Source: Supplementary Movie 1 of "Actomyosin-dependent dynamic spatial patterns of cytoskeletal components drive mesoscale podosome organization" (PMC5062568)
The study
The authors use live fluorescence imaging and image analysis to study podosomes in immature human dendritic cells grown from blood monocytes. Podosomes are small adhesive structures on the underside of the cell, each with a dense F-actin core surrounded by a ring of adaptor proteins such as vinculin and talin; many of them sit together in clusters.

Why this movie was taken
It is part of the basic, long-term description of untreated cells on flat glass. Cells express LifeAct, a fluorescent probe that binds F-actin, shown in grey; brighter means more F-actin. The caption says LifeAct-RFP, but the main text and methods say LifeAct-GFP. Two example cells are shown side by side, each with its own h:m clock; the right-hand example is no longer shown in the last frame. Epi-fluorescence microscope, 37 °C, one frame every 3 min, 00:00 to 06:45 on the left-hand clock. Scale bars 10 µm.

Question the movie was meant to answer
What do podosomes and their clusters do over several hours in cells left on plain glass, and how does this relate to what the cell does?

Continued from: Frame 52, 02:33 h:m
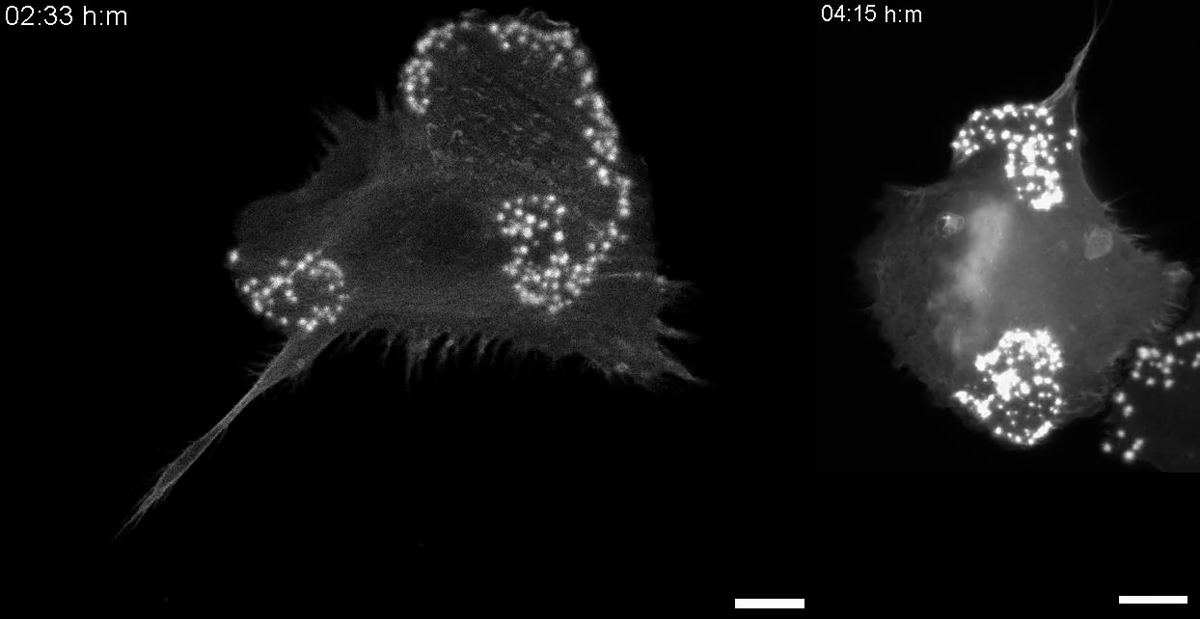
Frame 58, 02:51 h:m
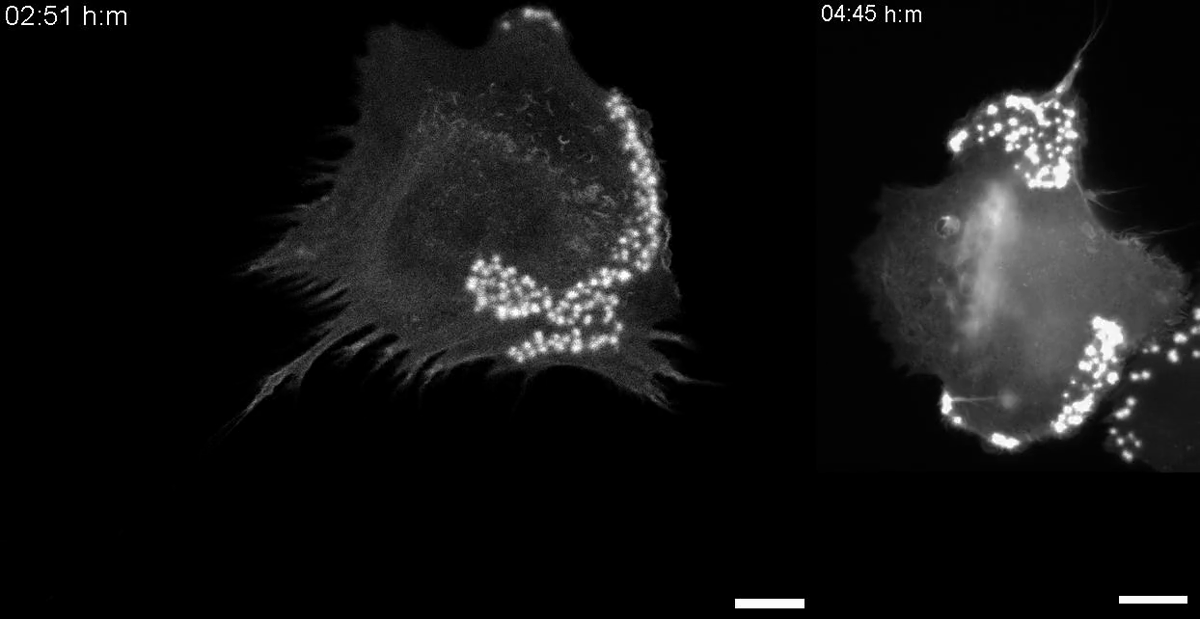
The left cell polarizes more clearly, now concentrating its podosomes on the side opposite the long arm. The rosette at the arm's base collapses to a few cores by 02:36 and is essentially gone by 02:39. The arm then keeps shortening, by about 20 µm over the whole interval, and the vacated side becomes spiky, probably under actomyosin contraction. Since the arm was already shortening before this, core loss may have eased its release rather than started it. At the upper margin the order is clearer: the arc loses its middle cores by 02:39 while the edge is still rounded, and only afterwards does the edge cave in there, deepening into a notch by 02:45-02:51. The arm-side fragment vanishes by 02:51, leaving an angular, core-free corner. Podosome loss thus precedes local withdrawal by a few minutes, as expected if podosomes hold the margin. Across the cell, the podosome-backed lateral margin advances about 5 µm, while the inner cluster densifies and sends a second branch toward the lower margin.

The right cell's lower cluster pushes inward until 04:25, collapses to the periphery by 04:30, regrows as lobes by 04:40, then loses its middle by 04:45. Regrowth within 5-10 min supports excitable assembly with brief inhibition. The process-base cluster again persists.

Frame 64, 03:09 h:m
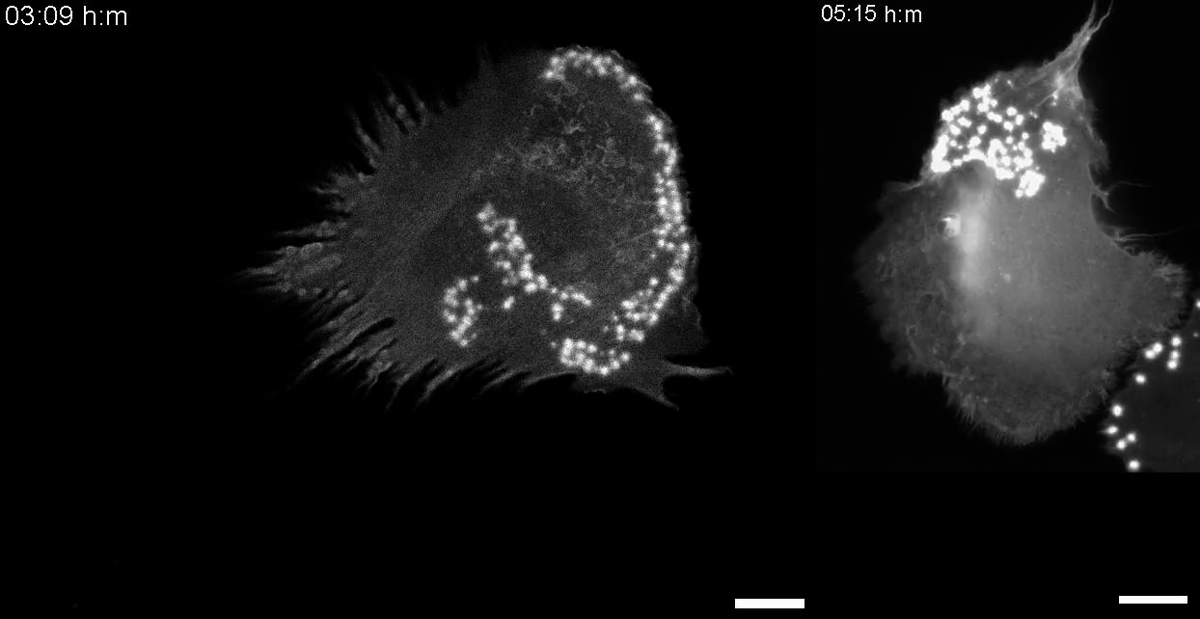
The left cell now has a clearer front and rear. Its isolated upper-lobe cores are gone by 02:57, after which that lobe and the neighbouring core-free corner pull in by roughly 15 µm. The remaining marginal row extends around the upper front as the lateral edge advances about 4 µm. The spiky rear shortens its lower tail, probably through actomyosin contraction once adhesion weakens. The inner cluster hollows at 02:54, and biased turnover probably then splits it into a rosette and a strand reaching into the body, so not all podosomes serve the front.

The right cell loses its entire lower cluster between 04:45 and 04:50, while the neighbouring cell keeps its cores, pointing to a cell-internal signal. No cluster regrows by 05:15, so recovery is not always rapid, yet that margin stays spread. The process-base cluster expands laterally at the same time, consistent with released shared components. It then retreats from the process itself, where F-actin bundles become visible by 05:15, so the "stable" site is also shifting.

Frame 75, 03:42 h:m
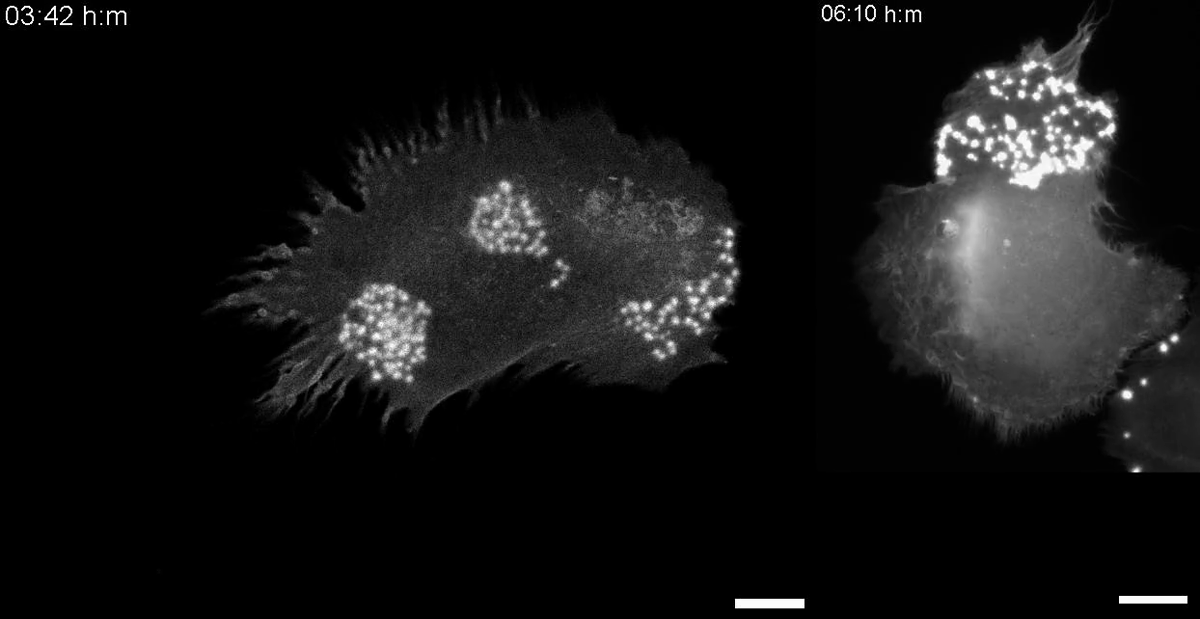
The left cell rebuilds podosomes beside its spiky, recently withdrawing margin, so its front-rear axis does not last. The small rosette fills into a dense cluster by 03:15, then shifts about 10 µm toward the spiky margin, which extends slightly. At the other end, the upper marginal row breaks by 03:15 and its isolated group is gone by 03:21. That side pulls in by about 9 µm, while the podosome-backed lateral edge advances about 6 µm. The inner strand joins the remaining row in a U-shaped band, whose middle dissolves between 03:36 and 03:42, leaving a compact body cluster and a marginal group. The vacated lower margin becomes concave beside F-actin bundles, probably under tension as the cell elongates between its end clusters.

The right cell repeatedly empties and refills the region around its process base. By 05:30 nearly all remaining cores are packed into one dense cluster at an inner flank and the process side is almost bare, with podosome area about halved in 5 min; by 05:40 cores cover the region again. The inner part is then largely lost by 06:00 and returns by 06:10. The lower region stays empty, so excitability is now confined locally.

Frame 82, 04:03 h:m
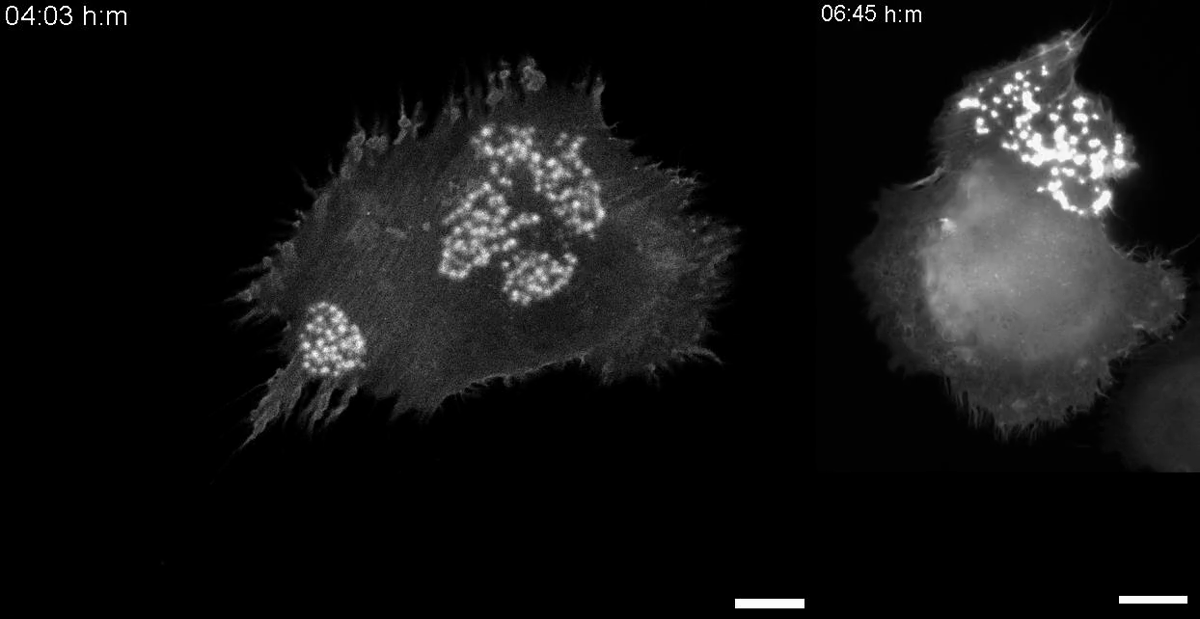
The left cell abandons its podosome-backed lateral front and rebuilds adhesion under its body, losing much of its end-to-end polarity. The marginal group is nearly gone by 03:48, as the curved F-actin folds beside it disappear, adding to the link between the two. That edge turns spiky but hardly retracts. Meanwhile the body cluster grows from about 11 µm to over 20 µm by 03:57, hollows at its centre, opens into a ring and by 04:03 breaks into lobes. Growth at the rim with later core loss inside fits excitable assembly with delayed inhibition; released shared components may feed it. The nearby upper margin moves out a few micrometres. The opposite cluster flattens toward the spiky tail, then shrinks into a rosette at its base.

The right cell clears its process side by 06:20, exposing F-actin bundles, and condenses its cores at one inner flank by 06:30. From 06:35 cores repopulate toward the process. The spread body stays podosome-free, so the site persists while its membership is repeatedly replaced.

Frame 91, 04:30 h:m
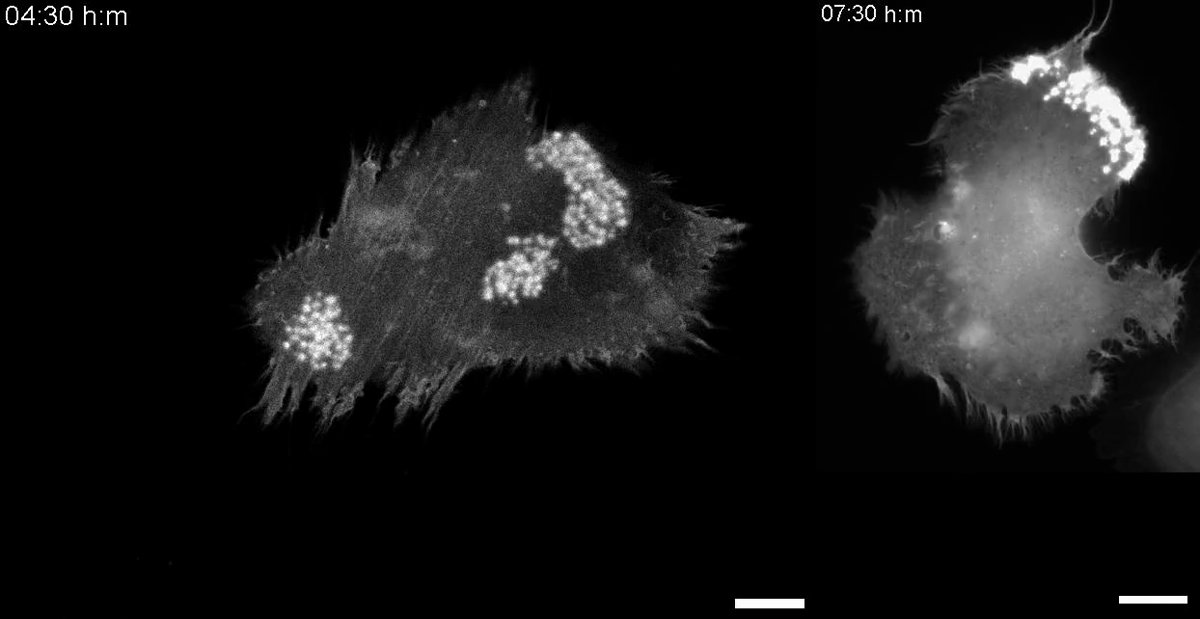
The right cell shifts its podosomes from the process base to an outward-bulging flank. Its sheet of cores splits by 07:00. The flank group hollows by 07:10, while the other dwindles and is gone by 07:20. The survivors condense, then form a dense crescent along the outer margin by 07:30. That margin rounds and advances several micrometres as the process thins to a tether, again linking podosomes with protrusion. The neighbouring core-free margin indents by about 6 µm and the adjacent lobe pulls back between probable retraction fibres, suggesting tension. The abandoned side nevertheless stays spread.

The left cell loses most of its large body ring within 3 min, keeping two compact clusters. Both expand by 04:12, as does the tail cluster, so recovery is initially shared rather than simple competition. Their phases then diverge: the tail cluster shrinks and partly recovers, while the inner body cluster loosens and contracts by 04:30. The outer one bends along the margin. Core-free upper margin retracts to a point beside oblique F-actin bundles, consistent with contractility.

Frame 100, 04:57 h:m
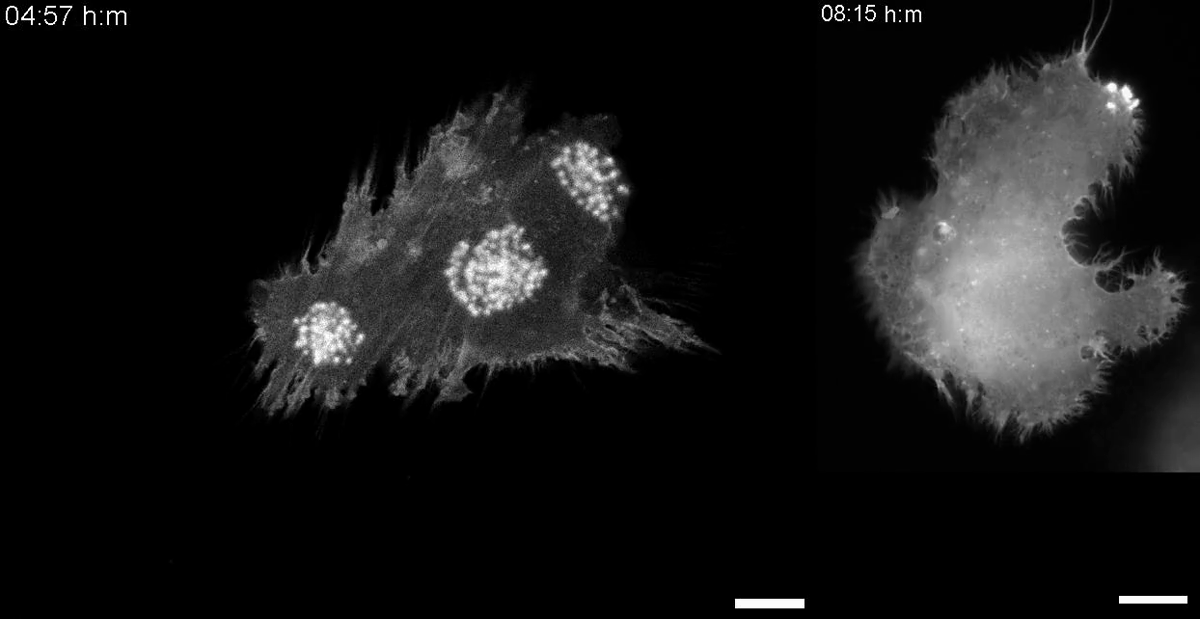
The left cell finally retracts the lateral side that lost its podosomes around 03:48. Between 04:36 and 04:48 the margin beside the outer cluster caves in, then that corner collapses by roughly 15 µm, leaving thin probable retraction fibres. The delay of nearly 50 min suggests that core loss permits withdrawal, while release of remaining contacts under actomyosin tension probably sets its timing. Podosomes now occupy three separate clusters spaced along the cell. The inner one grows from about 10 to 14 µm as the outer band thins to a crescent by 04:48, then rounds up; exchange of components is possible, although the tail cluster stays compact throughout.

The right cell nearly exhausts its last podosome site. Its marginal crescent gathers into a round cluster by 07:40, hollows and loosens by 07:50, then shrinks rapidly after 08:00 to a handful of cores. The vacated flank turns spiky and its bulge flattens, yet the body stays spread, so other adhesions must hold it.

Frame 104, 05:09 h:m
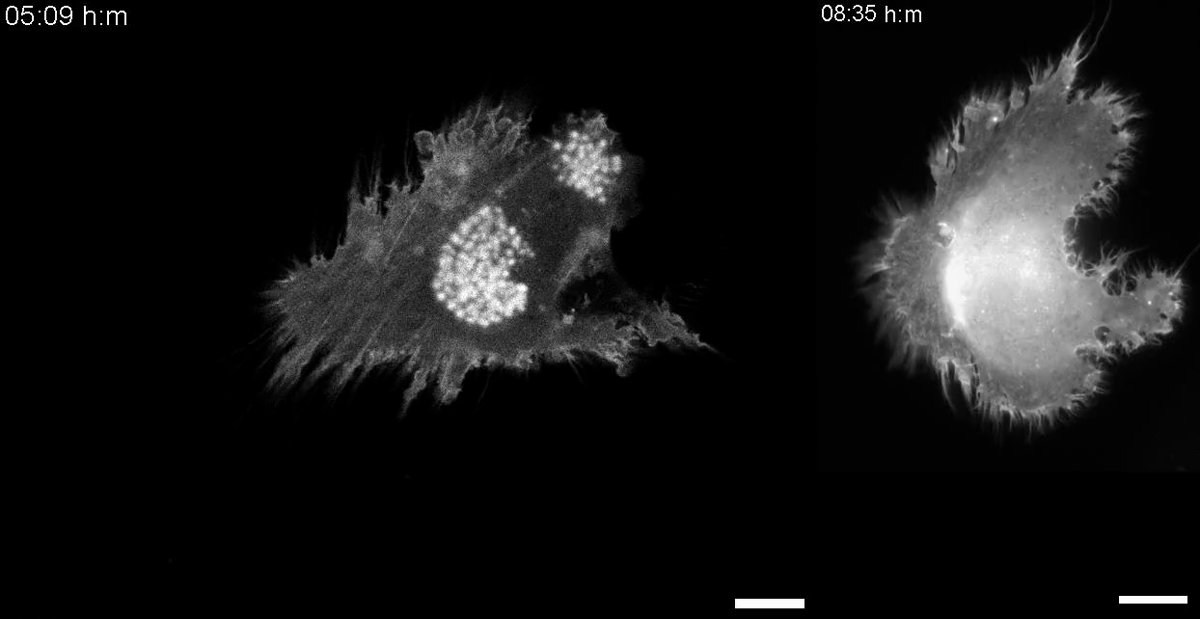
The left cell withdraws podosomes from its tail and consolidates them in the body. The tail cluster shrinks at each time point from 04:57 and is gone by 05:09, leaving fine F-actin bundles running toward a more pointed, spiky end, probably under actomyosin tension. The body cluster meanwhile grows from about 14 to 17 µm and fills its gaps, so released components may feed it. It then loses cores on one side by 05:09, opening a notch toward the retracting margin. There, thin cytoplasm gives way beside the trailing corner, which stays attached as a narrow strip. The outer cluster shifts a few micrometres with its slightly advancing edge.

The right cell loses its last podosomes by 08:20 and builds none by 08:35. Its outline stays largely spread and spiky, supporting adhesion by other contacts. F-actin signal gathers in the cell body, sharply along one flank; in epi-fluorescence this may mean thickening through contraction rather than new actin assembly.

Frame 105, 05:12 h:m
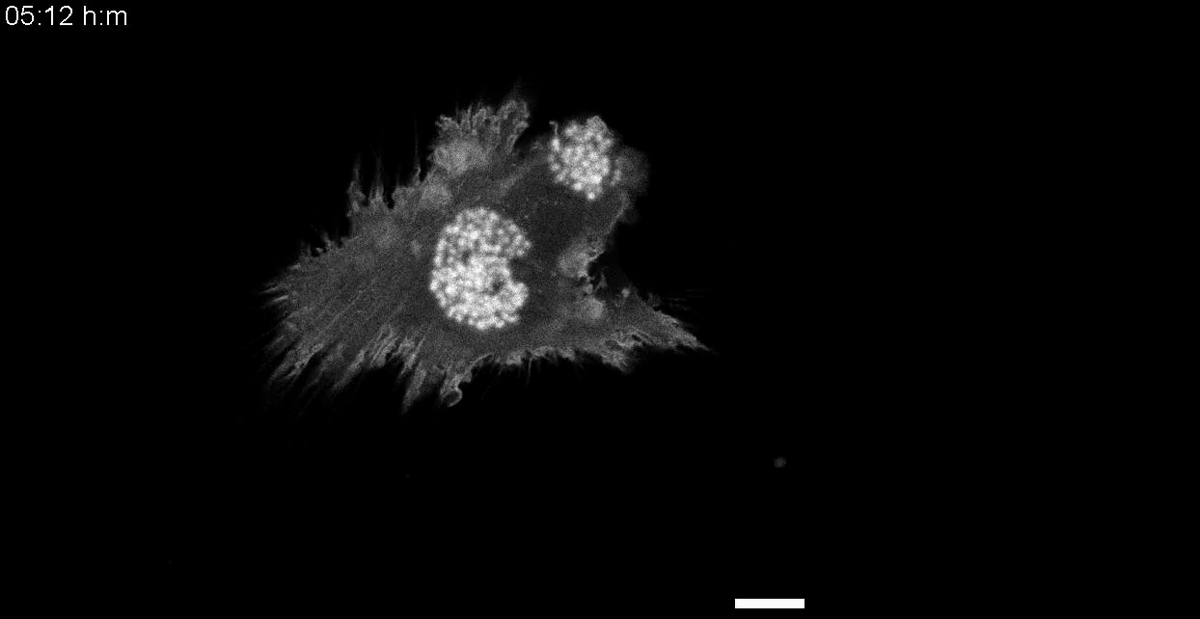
The left cell keeps its podosomes in two sites and continues to lose cores on the side of the body cluster facing the retracting margin. The notch there deepens and a small core-free pocket opens beside it, making the cluster kidney-shaped, while its far border holds and its length stays near 17 µm. Local disassembly that outpaces new nucleation would explain this, although one 3-min step cannot show whether the notch will widen into a ring. The outer cluster packs slightly closer behind its thin, bulging edge. Between the two sites, the ragged gap in the thin cytoplasm is gone, leaving a concave margin with F-actin-rich patches, probably membrane folding up as it is pulled in. The trailing corner remains attached, and the tail stays spiky and podosome-free.

The right cell's recording has simply ended, so its disappearance is not detachment. Whether it would have rebuilt podosomes, as it did after its early, nearly podosome-free state, remains unknown.

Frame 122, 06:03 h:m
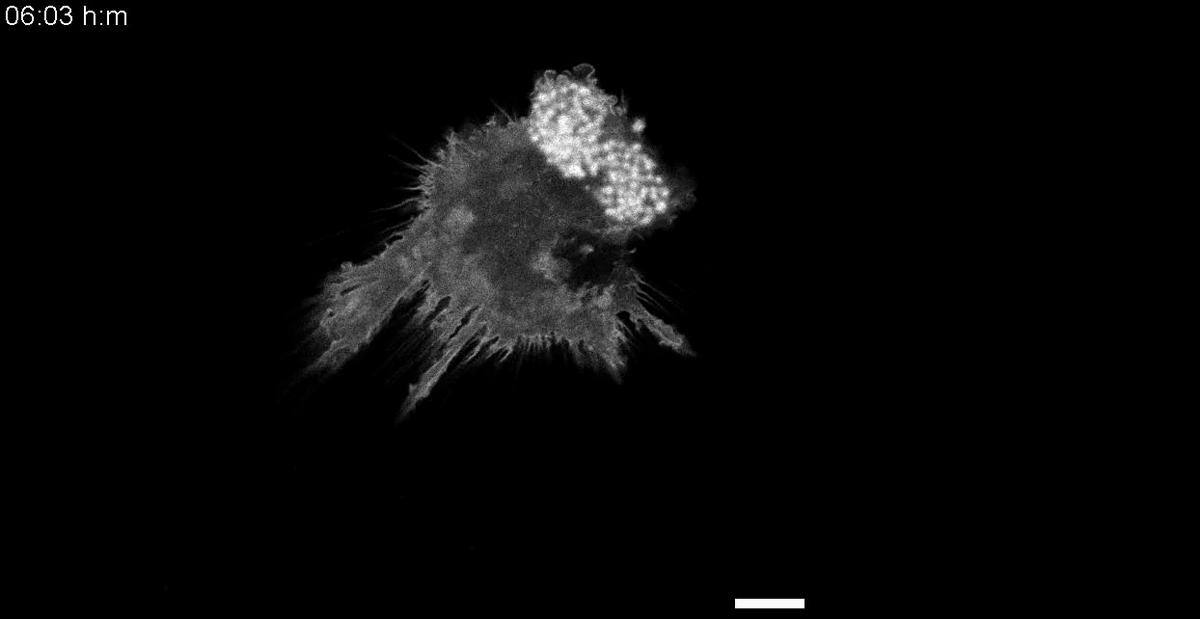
The cell shifts all its podosomes to the outer cluster, giving it one clear front. The notch in the body cluster does not widen into a ring: it cuts across by 05:21, and the cluster shrinks to about 13 µm by 05:30. The rest then goes all at once, within a single 3-min step, and is absent by 05:33; that is about one core lifetime in other dendritic cells (196 s, PMC4179490), so nucleation probably stopped across the whole remnant together. The outer cluster barely changes until 05:21, then grows from about 11 to 20 µm by 05:45. This sequence fits released actin regulators or core components feeding the survivor, although regional signalling could also explain it.

The margin there advances about 6-7 µm with looped membrane folds, probably ruffles, at its tip, again linking podosomes with protrusion. By 05:54 the cluster loses cores on its outward side, and by 06:03 it is two joined lobes, so biased turnover continues inside the new front.

The podosome-free rear pulls in by roughly 7 µm and splits into narrow tails between probable retraction fibres, consistent with actomyosin contraction against a few remaining contacts. The trailing corner thins but still holds.

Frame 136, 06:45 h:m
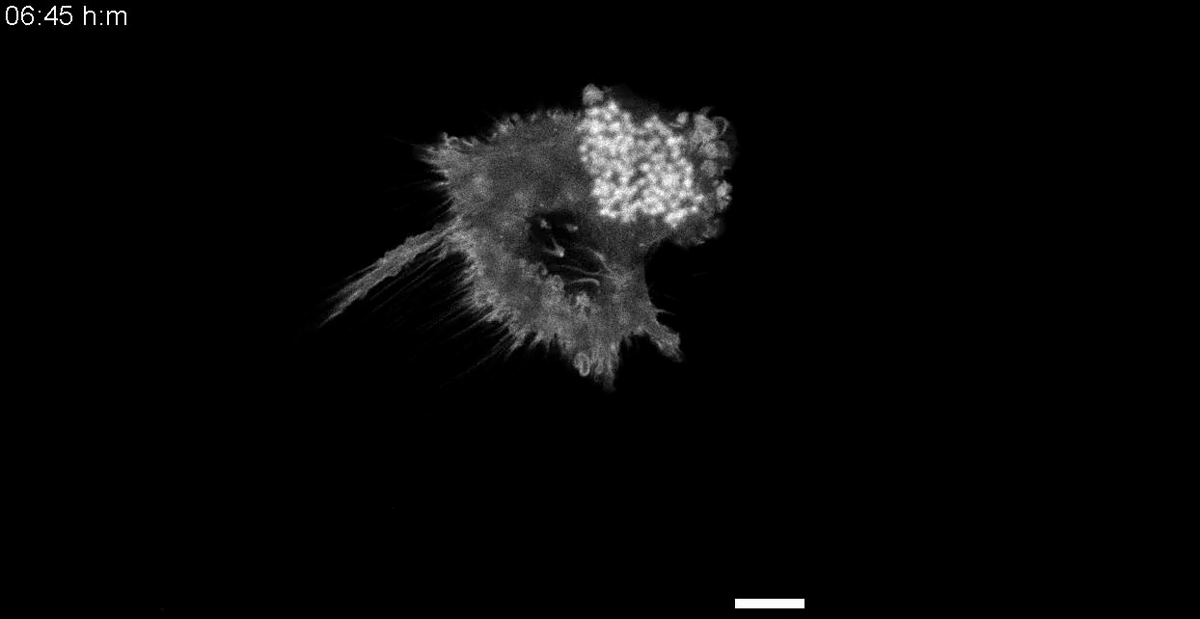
The cell turns its front sideways by dissolving one podosome lobe and enlarging the other. The two lobes separate by 06:18; the upper one dwindles to a few cores by 06:24 and is gone by 06:27, and its pointed margin flattens almost at once, unlike the 50-min delay seen earlier. The lower lobe first compacts, then grows from about 12 to 18 µm, mainly from 06:18, again consistent with it taking up released components, or with a shift in regional activation. Ruffles reach past this cluster by 06:09-06:18, before it expands, and then fluctuate; the margin nets roughly 6 µm, so protrusion can precede podosome assembly rather than simply follow it.

The rear withdraws one tail by 06:18 and thins the other to a single strand, probably by actomyosin contraction. Fine F-actin bundles sharpen across an enlarging dim, podosome-free area, perhaps thin cytoplasm under tension. The recording ends with one large, still-remodelling cluster at the front.

